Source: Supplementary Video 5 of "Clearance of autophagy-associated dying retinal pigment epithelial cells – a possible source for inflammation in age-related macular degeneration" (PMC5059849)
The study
The authors stress human retinal pigment epithelial (RPE) cells with serum deprivation and hydrogen peroxide, a treatment used to induce autophagy and cell death, then mix them with human phagocytes and ask what becomes of them. It serves as an in vitro model for age-related macular degeneration.

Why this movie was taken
It accompanies tests using the autophagosome marker GFP-LC3. ARPE-19 cells (a human RPE line), most likely transiently transfected with GFP-LC3 (green), treated with peroxide (1 mM, 2 h) and not sorted, are co-incubated with human monocyte-derived macrophages labelled with CMTMR (orange-red), apparently without the glucocorticoid triamcinolone. The file has no descriptive caption; that green is GFP-LC3 rather than the CFDA-SE dye used in other assays is inferred. Transfection is transient, so not every ARPE-19 cell need be green. Single panel: fluorescence over transmitted light (PlasDIC). Methods give one image per 5 min for 24 h, but 143 frames do not match this, so the interval is uncertain. Scale bar at bottom right, value not legible.

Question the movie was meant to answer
How do the macrophages and the green ARPE-19 cells behave and interact over time, and what happens to the green signal?

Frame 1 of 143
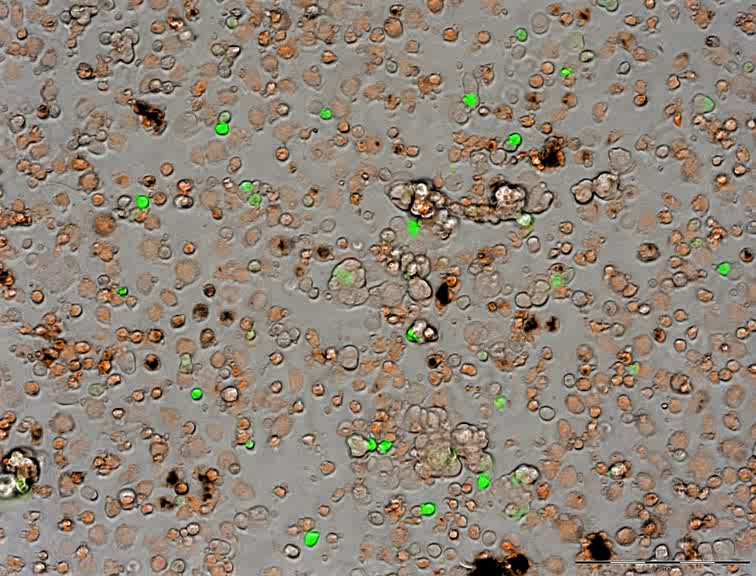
This co-culture tests how macrophages deal with dying retinal pigment epithelium. In the healthy eye, RPE cells form an attached sheet and are themselves phagocytes. Here ARPE-19 cells have been stressed with peroxide, which can drive autophagy and, when damage exceeds repair, death. During autophagy, LC3 is lipidated and moves from the cytosol onto autophagosomes, so GFP-LC3 would turn from diffuse to punctate; at this magnification puncta cannot be resolved, and the signal serves mainly to tag expressing cells. From other work, macrophages recognise exposed phosphatidylserine on dying cells, engulf them and acidify the phagosome, which quenches and degrades GFP. Loss of signal could therefore mean digestion, but also leakage through a ruptured membrane.

The ARPE-19 cells are already detached in shape: the brightest GFP-LC3 cells are compact and rounded, mostly single, while others are larger and faint, probably from uneven transient expression or early leakage. Clumps of large, unlabelled cells are probably untransfected ARPE-19. CMTMR-labelled macrophages greatly outnumber GFP-LC3 cells; many are small and round, others flatter and paler, suggesting incomplete spreading. Several touch GFP-LC3 cells, including pairs in the close-up, but a single frame cannot separate chance contact from binding, and no engulfment is yet evident.

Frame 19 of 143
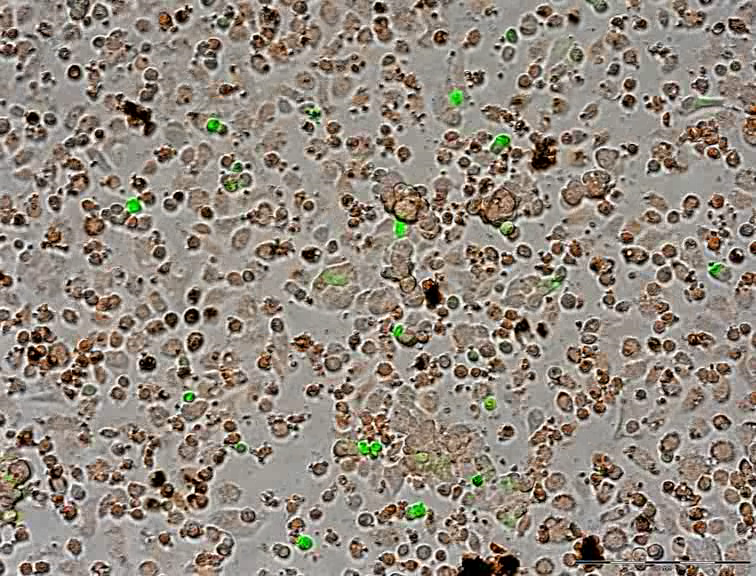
The stressed ARPE-19 population is splitting into cells that can still attach and cells that are starting to die. Several faint GFP-LC3 cells spread: one near the upper right edge goes from rounded to a tapered spindle, and another beside the central clumps elongates. The lower, largely unlabelled clump flattens, its lobes merging into a sheet, while the two central clumps stay rounded. Spreading needs ATP, integrin adhesion and actin assembly, so these cells are probably viable; this weakens my earlier suggestion that faint signal meant leakage and favours low expression or flatter shape.

Most bright, compact cells stay round and retain GFP-LC3, so they are not rapidly cleared. A small one on the left fades almost completely within the first few frames. Late in the interval two others change abruptly: one in the upper field draws in and becomes lobed and ragged, and one below the lower clump contracts from a broad shape into a small dark body. Such fast contraction with a lobed outline fits actomyosin-driven blebbing in a dying cell; nibbling by adjoining phagocytes is less likely, because both change as whole cells. Macrophages gather around some bright cells, but complete engulfment is not resolved. The focus shift makes overall CMTMR dimming unreliable as dye loss.

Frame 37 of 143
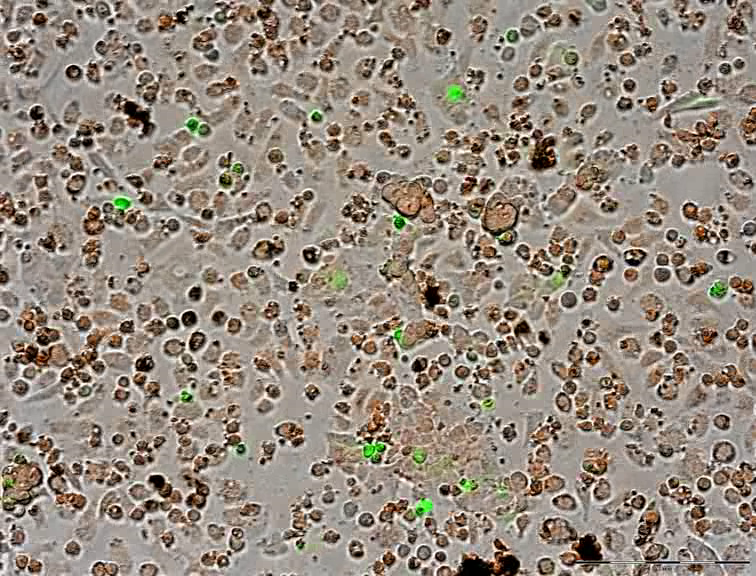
Several GFP-LC3 cells now die in recognisable steps, while surviving cells strengthen their attachments. The cell near the lower edge is a compact, dark-edged body until a smooth, bright balloon swells out beside it; the balloon then fades within a few frames and leaves the dark body behind. In the upper centre, a cell pressed among macrophages shrinks and darkens, shows a brief bright patch beside its dark core, and is dark by the end. A third, below the lower clump, turns ragged, condenses, and in the last two frames pushes out the same kind of balloon, still full. Cytosol entering a large bleb that later empties fits membrane failure: in other dying cells blebbing progresses to ballooning and lysis, called secondary necrosis (PMC5216131). A dark body partly masks fluorescence over it, so some of each dimming and flare is optical, but the emptying is not. Macrophages touch the upper-centre cell, so uptake of remains is possible there; none visibly closes around a target.

The cell under the left central clump also condenses abruptly. The spindle-shaped GFP-LC3 cell lengthens as its signal thins, probably reflecting flattening, and slender unlabelled cells stretch out on the left. The two central clumps round into smooth-edged aggregates, probably through cell–cell adhesion and actomyosin tension.

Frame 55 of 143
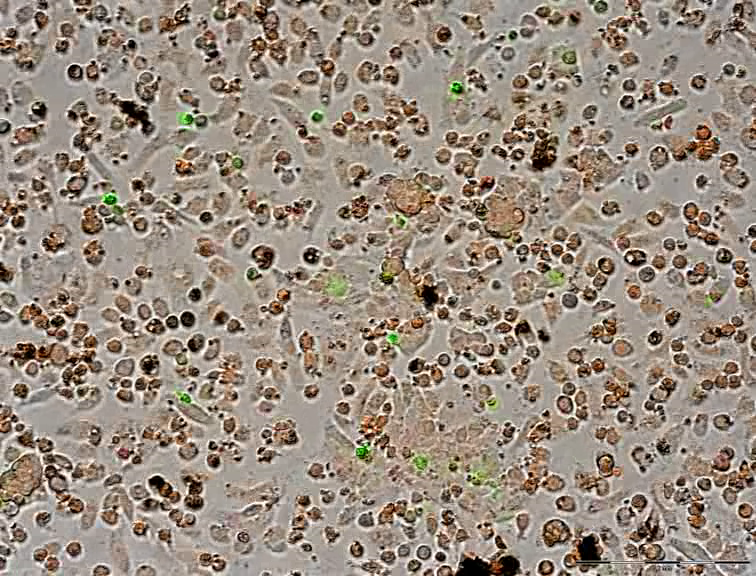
GFP-LC3 is lost in two ways, by emptying balloons and by slower shrinkage of condensed bodies. The balloon on the cell below the lower clump fades within about three frames and leaves its dark body in place, so detachment does not explain the loss and membrane rupture does. At the right edge, a condensed cell stays bright until near the end; its signal then shifts to a patch beside a dark core and dwindles to a small remnant, probably by the same leakage. The lower-centre cluster shrinks more gradually to one compact body among macrophages, which could include piecemeal uptake, but internalisation is not resolved. The upper-centre cell, broad and diffuse for the first half, condenses within a few frames into a small, dark-edged body, consistent with shrinkage as it dies.

The spindle-shaped cell near the upper right keeps its form while its GFP-LC3 almost disappears, so dimming need not mean death; thinning, bleaching or autophagic turnover of the reporter are possible. On the left, an unlabelled cell elongates beside a GFP-LC3 body that remains at its tip. The right central aggregate loses its smooth outline and flattens, so its earlier rounding was temporary; the left one stays compact and its lobes merge further.

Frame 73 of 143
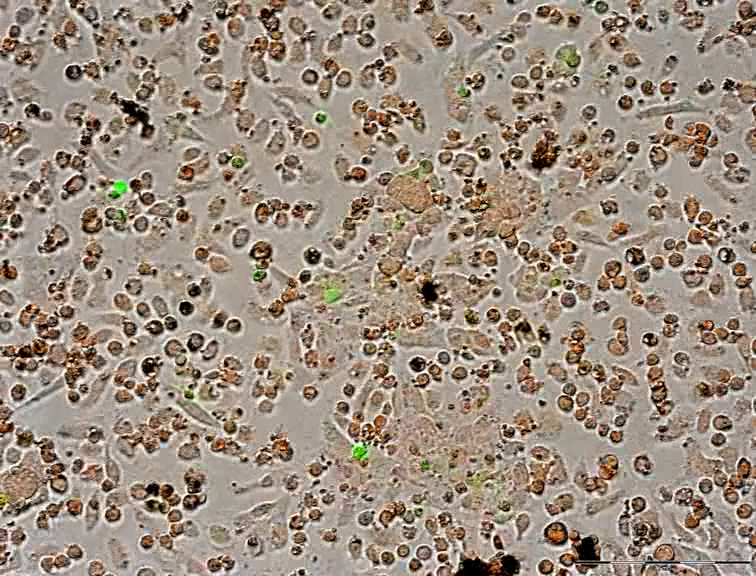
GFP-LC3 cells keep dying one at a time, and whether a balloon stays sealed decides how long the reporter lasts. In the upper field, a condensed body that had dimmed flares around the middle of the interval as a bright patch swells beside its dark core; within about five frames the patch is gone and only a faint core remains. That fits swelling and membrane rupture far better than digestion. An upper-left neighbour loses a similar patch over several frames and leaves a dark body, suggesting slower leakage. The bright body in the centre turns granular as it fades, compatible with breakup, leakage or degradation after uptake; no macrophage is seen enclosing it.

Two bodies gain signal instead. On the left, a smooth balloon swells out beside a dark core and stays bright to the end, so its membrane probably still holds protein. The one beside the lower clump broadens, perhaps by swelling. Their gain argues against uniform bleaching. Another GFP-LC3 cell remains against a large dark cell throughout, showing that prolonged contact need not end in prompt clearance.

The unlabelled spindle keeps its shape while the GFP-LC3 body at its tip dims. The right central aggregate breaks up its outline further; the left stays compact.

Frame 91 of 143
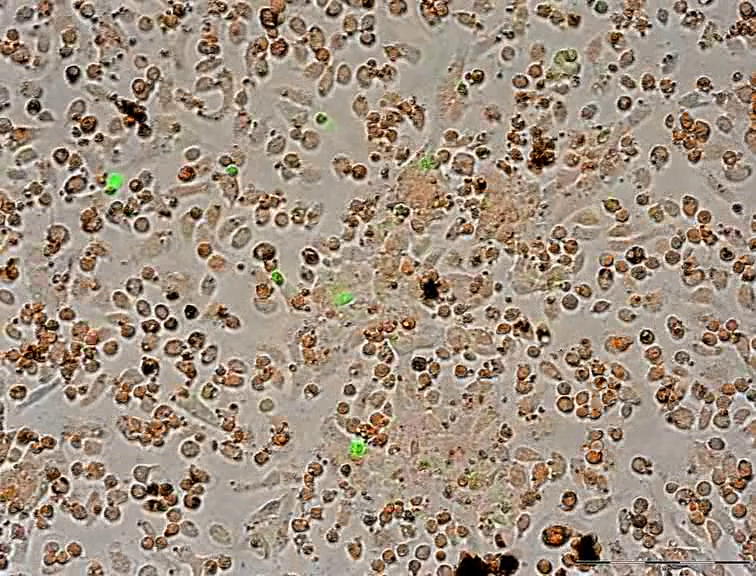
The remaining GFP-LC3 cells hold their signal better in this interval, for different reasons. The upper-left one is a smooth, bright balloon attached to a small dark core; it keeps its size and signal throughout, so the bleb membrane is probably sealed although the cell is very likely dying. The body beside the lower clump stays bright and gains a diffuse halo, perhaps by swelling. In the centre, a broad, attached GFP-LC3 cell becomes brighter and more tapered, probably still alive. The dimmer companion below the upper-left balloon fades gradually, as does the GFP-LC3 body at the tip of the unlabelled spindle. Despite the many macrophages nearby, none of the bright targets is taken up.

The GFP-LC3 cell that had stayed against the large dark cell shifts about a cell diameter sideways and becomes brighter and more oval. That contact was therefore loose or reversible, although pulling by a neighbour could also move it. In the upper field, a small condensed body shows a faint, diffuse patch at its side, clearer than before. This could be a small bleb holding cytosol, which would favour membrane failure over digestion, though debris is possible.

The left central aggregate, until now compact, loses its smooth edge and flattens, as its right neighbour did earlier, and a weak GFP-LC3 patch appears at its upper edge.

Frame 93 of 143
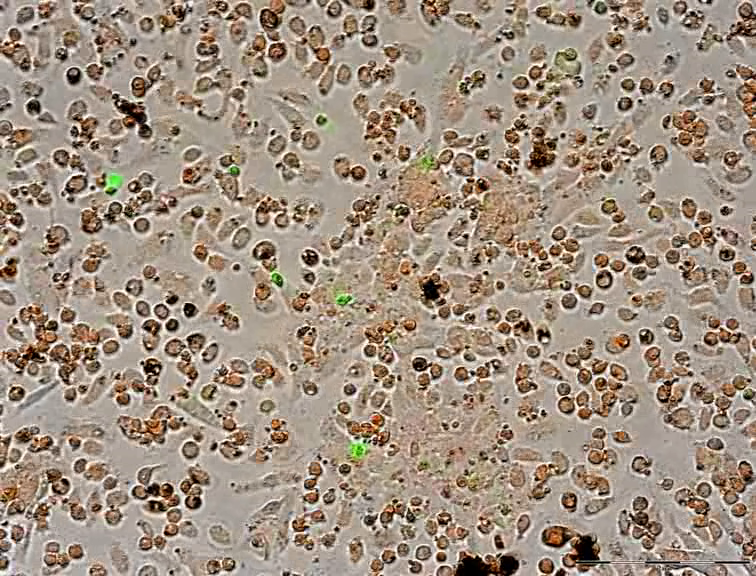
The central GFP-LC3 cell begins to contract over this short interval, while the other targets stay in place without being engulfed. Its footprint shrinks by about a fifth in two frames, and in the last frame its smooth, tapered body turns smaller, darker-edged and patchy. Neighbouring bodies keep their outlines, so a general focal change explains this poorly; contraction after loss of adhesion, possibly the start of death, is more likely, though two frames cannot prove it lasts. No macrophage closes around it.

The upper-left balloon keeps its signal and its dark core, with only a slight change of outline. Macrophages in the left-hand clusters shift and regroup slightly, so at least some are probably still motile, but they show no clear convergence on GFP-LC3 targets. Being close to a target is evidently not enough for prompt uptake; the macrophages may be poorly engaged, or the bodies may lack strong "eat-me" signals.

The faint patch beside the small upper-field body persists. Freely escaped cytosol should disperse quickly, so the patch is more likely a membrane-bound bleb or adherent material. The elongated unlabelled cells on the left keep their shape, consistent with stable adhesion.

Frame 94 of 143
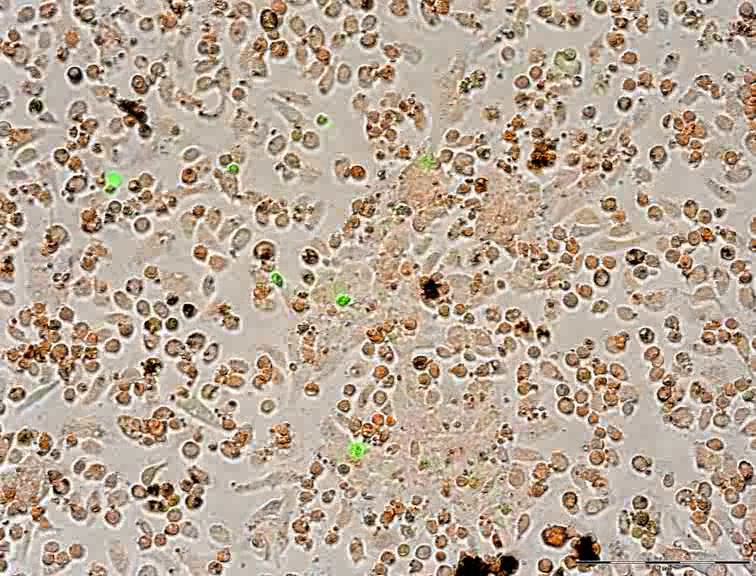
The co-culture barely changes over this single step, and no GFP-LC3 cell is engulfed or lost. The central cell keeps the compact, dark-edged form it took on in the previous frame, now more even and oval. Its contraction was therefore not a passing flicker; it fits a cell that was attached and is letting go, while its membrane still retains GFP-LC3. The upper-left balloon also still holds its reporter beside its dark core.

The macrophages make only small local moves, no larger than in other steps: a few in the left-hand clusters shift against their neighbours, and none closes around a GFP-LC3 target. That fits weak motility or passive jostling, and one step cannot separate them. The diffuse patch beside the small upper-field body looks smaller and tighter, but the whole background brightens abruptly in this frame, so this cannot be called dispersal or retraction of a bleb. The elongated cells stay anchored. The faint greenish cast on many cells appears with the brighter background, so it is not new GFP-LC3 expression or uptake.

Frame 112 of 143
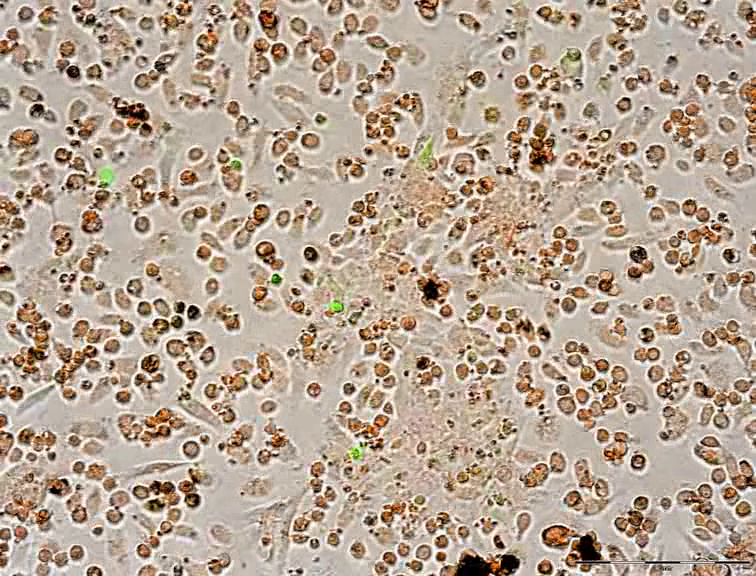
Some ARPE-19 cells are still extending while others round up and lose reporter. At the upper edge of the left central aggregate, a weak GFP-LC3 patch lengthens into a tapered cell without a clear rise in signal. Its lengthening suggests a living, adherent cell extending by actin assembly and new integrin adhesions. In the lower left, an unlabelled short spindle, probably ARPE-19 by shape, also lengthens steadily, so adhesive capacity survives late in the co-culture.

The central GFP-LC3 cell goes the other way: it completes its rounding early in the interval, then late becomes smooth and loses part of its dark edge while still bright, perhaps swelling. The body beside the lower clump holds its size at first, then shrinks in the second half, and the small upper-field body fades to a trace as its adjoining patch disappears. Condensation, slow leakage or piecemeal uptake could explain these losses; no macrophage visibly encloses either. The upper-left balloon stays round and bright but loses roughly a quarter of its signal, consistent with slow leakage or bleaching. Left-hand macrophages regroup within their clusters without converging on it, suggesting local motility without effective targeting.

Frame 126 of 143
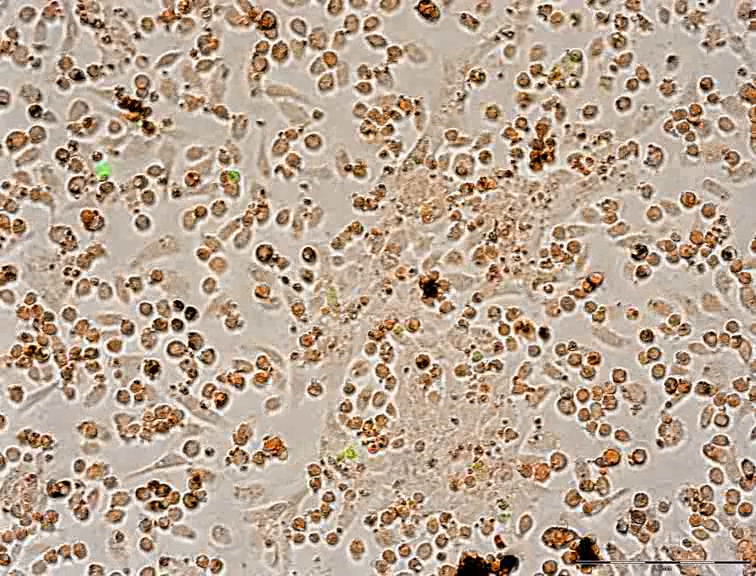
GFP-LC3 cells are lost abruptly in this interval, including one I took for a survivor. The tapered cell at the edge of the left central aggregate pulls in around frames 115–117 to a brighter, compact body pressed against an adjoining macrophage-like cell, holds there for several frames, then vanishes in a single step. Contraction before loss suggests adhesion failure and death, so its earlier lengthening did not guarantee lasting viability. The last step is too abrupt for digestion; rupture is likeliest, with detachment or displacement possible.

The central body drops to a faint patch within one or two frames of the start. The small one to its upper left swells into a pale balloon, which fades over the next two frames and leaves its dark core behind, a clear sign of leakage rather than uptake. The body beside the lower clump fades more slowly and becomes mottled, consistent with fragmentation or partial uptake, although its abrupt change of texture coincides with an image refresh. The upper-left balloon dims but persists despite nearby macrophages, and a small dark round cell now lies close beside it.

The unlabelled spindle in the lower left widens late into a triangular cell with a long tail, probably by extending a lamella, so some cells, probably ARPE-19, still remodel their adhesions.

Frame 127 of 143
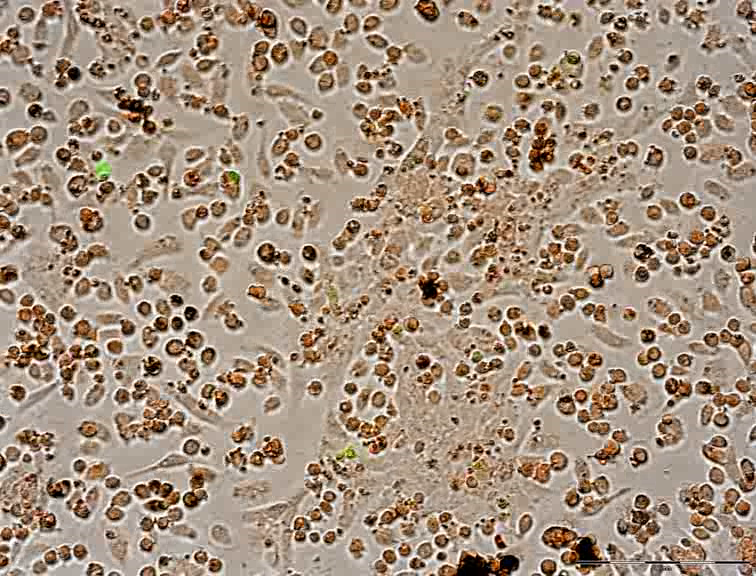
Nothing decisive happens in this single step: the remaining GFP-LC3 bodies neither disappear nor become visibly enclosed. The upper-left balloon, still attached to its dark core, and the smaller body to its right, which touches macrophages, keep their signal, and the mottled body beside the lower clump looks much the same. Their reporter therefore still seems to be retained, and contact alone is again not producing prompt clearance.

To the right of the clumps, CMTMR-labelled cells shift by a fraction of a cell diameter, no more than in other single steps, and some neighbours close up. A few outlines also look smeared where the image darkens and is redrawn, so changes of cell shape here cannot be read as crawling. Small, dark-rimmed cells sit on the edge of a large, pale, unlabelled cell, probably ARPE-19, in nearly the same places as before. This could be stable binding, but uptake is not resolved. The elongated cells remain anchored.

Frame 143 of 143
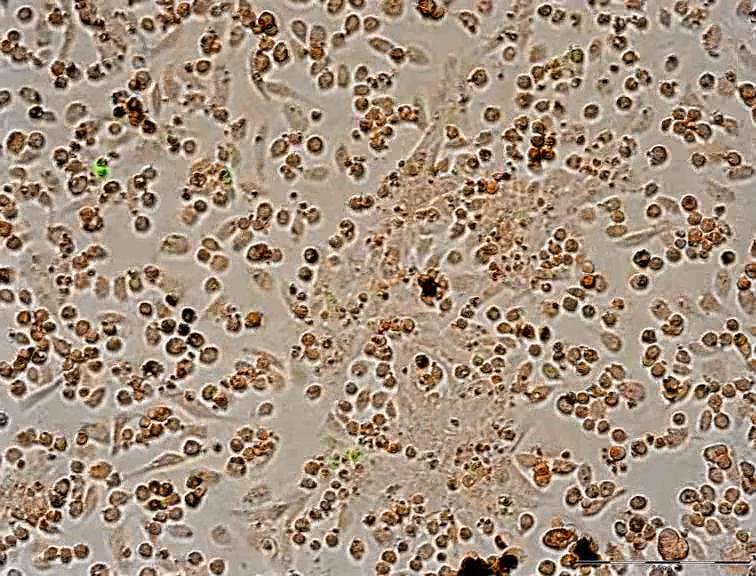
By the end, the last GFP-LC3 bodies are losing reporter, each in its own way. The upper-left balloon keeps its signal through most of the interval; around frame 136 its own dark core comes to lie over it, and a small dark round cell, which had been closing in, presses onto it from the other side, so the signal ends smaller and partly around that cell. This could be nibbling or early uptake by a macrophage, but overlap would look the same. The smaller body to its right condenses, becomes crowded by macrophages and thins to a faint sliver, so uptake is possible there too. The mottled one beside the lower clump stays ragged, then thins and breaks up in the last few frames, favouring disintegration or piecemeal removal over sudden leakage; a dark granular body beside it pales and scatters at the same time.

Adherent cells also diverge: an unlabelled, tapered cell on the left retracts early into a compact oval, probably through weakened adhesion, while the lower-left spindle stays extended. Macrophages regroup locally, some forming a chain.

Overall, GFP-LC3 loss is nearly complete but unsynchronised. Several losses earlier in the movie ended in ballooning and leakage; how much the rest owe to digestion, detachment or bleaching is not shown.

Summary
Healthy RPE cells form an attached sheet and are themselves phagocytes. Here, peroxide-stressed ARPE-19 cells meet a large excess of CMTMR-labelled macrophages. From other work, macrophages bind "eat-me" signals on dying cells, engulf them and degrade their contents, which would extinguish GFP-LC3; dying cells that are not cleared instead swell and lyse.

At frame 1, about twenty ARPE-19 cells are brightly labelled, mostly compact and rounded. By frame 19 the population divides: some faint GFP-LC3 cells and the lower unlabelled clump, probably ARPE-19, spread, while most bright cells stay round and a few contract. From then on bright cells are lost one at a time. Several follow the same steps: contraction to a dark-edged body, a smooth balloon swelling out beside it, then emptying of the balloon, often within a few frames. About half the total signal has gone by frame 37 and more than 80% by frame 55. The remainder holds fairly steady to about frame 94, then most of it is lost by frame 126. At frame 143, one clearly bright body and a few traces remain.

Meanwhile the two central aggregates round up by frame 37 and later flatten, and spindle-shaped cells extend around them. The macrophages regroup locally in clusters. Frame numbers are given because the real interval is uncertain.

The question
The movie answers partly. It clearly shows the reporter's fate: GFP-LC3 is lost almost completely but cell by cell. It also shows a likely route for several losses. Balloons empty beside a dark body that stays behind at frames 31–37 (lower edge), 36–39 (below the lower clump), 64–70 (upper field) and 114–117 (left of centre). This fits membrane rupture and leakage better than digestion or bleaching. From other work, peroxide kills RPE cells mainly by RIPK3-dependent necrosis with blebbing and membrane leakage (PMC3877549), and apoptotic cells that are not cleared can balloon and lyse (PMC5216131); this movie cannot separate the two.

The interaction is less clear. Macrophages surround and touch GFP-LC3 cells, yet show no general convergence, and some contacts last without prompt clearance (frames 55–94). The best hints of uptake are a dark round cell pressing onto the upper-left balloon and macrophages crowding its smaller neighbour, both in frames 134–143, but overlap would look the same. Engulfment is never resolved, and neither are LC3 puncta. A companion movie in the same format also loses its signal, with at least one similar balloon, but its treatment is not stated here, so it is no control. Macrophages might still hasten death or remove what is left.

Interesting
1. The central aggregates round up (frame 37), then flatten in turn, the right from about frame 45 and the left by about frame 85. Cell–cell tension may first dominate, then yield to adhesion to the substrate, suggesting that stressed ARPE-19 cells can recover. I am confident of the shape change, but not of the cause or cell identity. Test: label RPE cells separately, add a viability dye, and inhibit myosin II or integrins.

2. Apparently adherent GFP-LC3 cells still die late. The central cell contracts at frames 92–95 and empties at 112–114; the tapered one lengthens by frame 112, contracts at 115–117 and vanishes at 123. Delayed death could follow apparent recovery. The sequences are clear; death is only probable. Test: image annexin V, a membrane-impermeant DNA dye and a caspase reporter, with and without macrophages and with a RIPK1 inhibitor.

3. The upper-left balloon forms around frame 63 and keeps its reporter for some eighty frames, whereas others empty within a few. Its membrane may have resealed or failed to rupture, and it may lack "eat-me" signals or display "don't-eat-me" signals such as CD47. Persistence is clear; the reason is a guess. Test: add a dye that enters only leaky membranes, stain phosphatidylserine, block CD47, and use a pH-sensitive target dye with confocal sections.

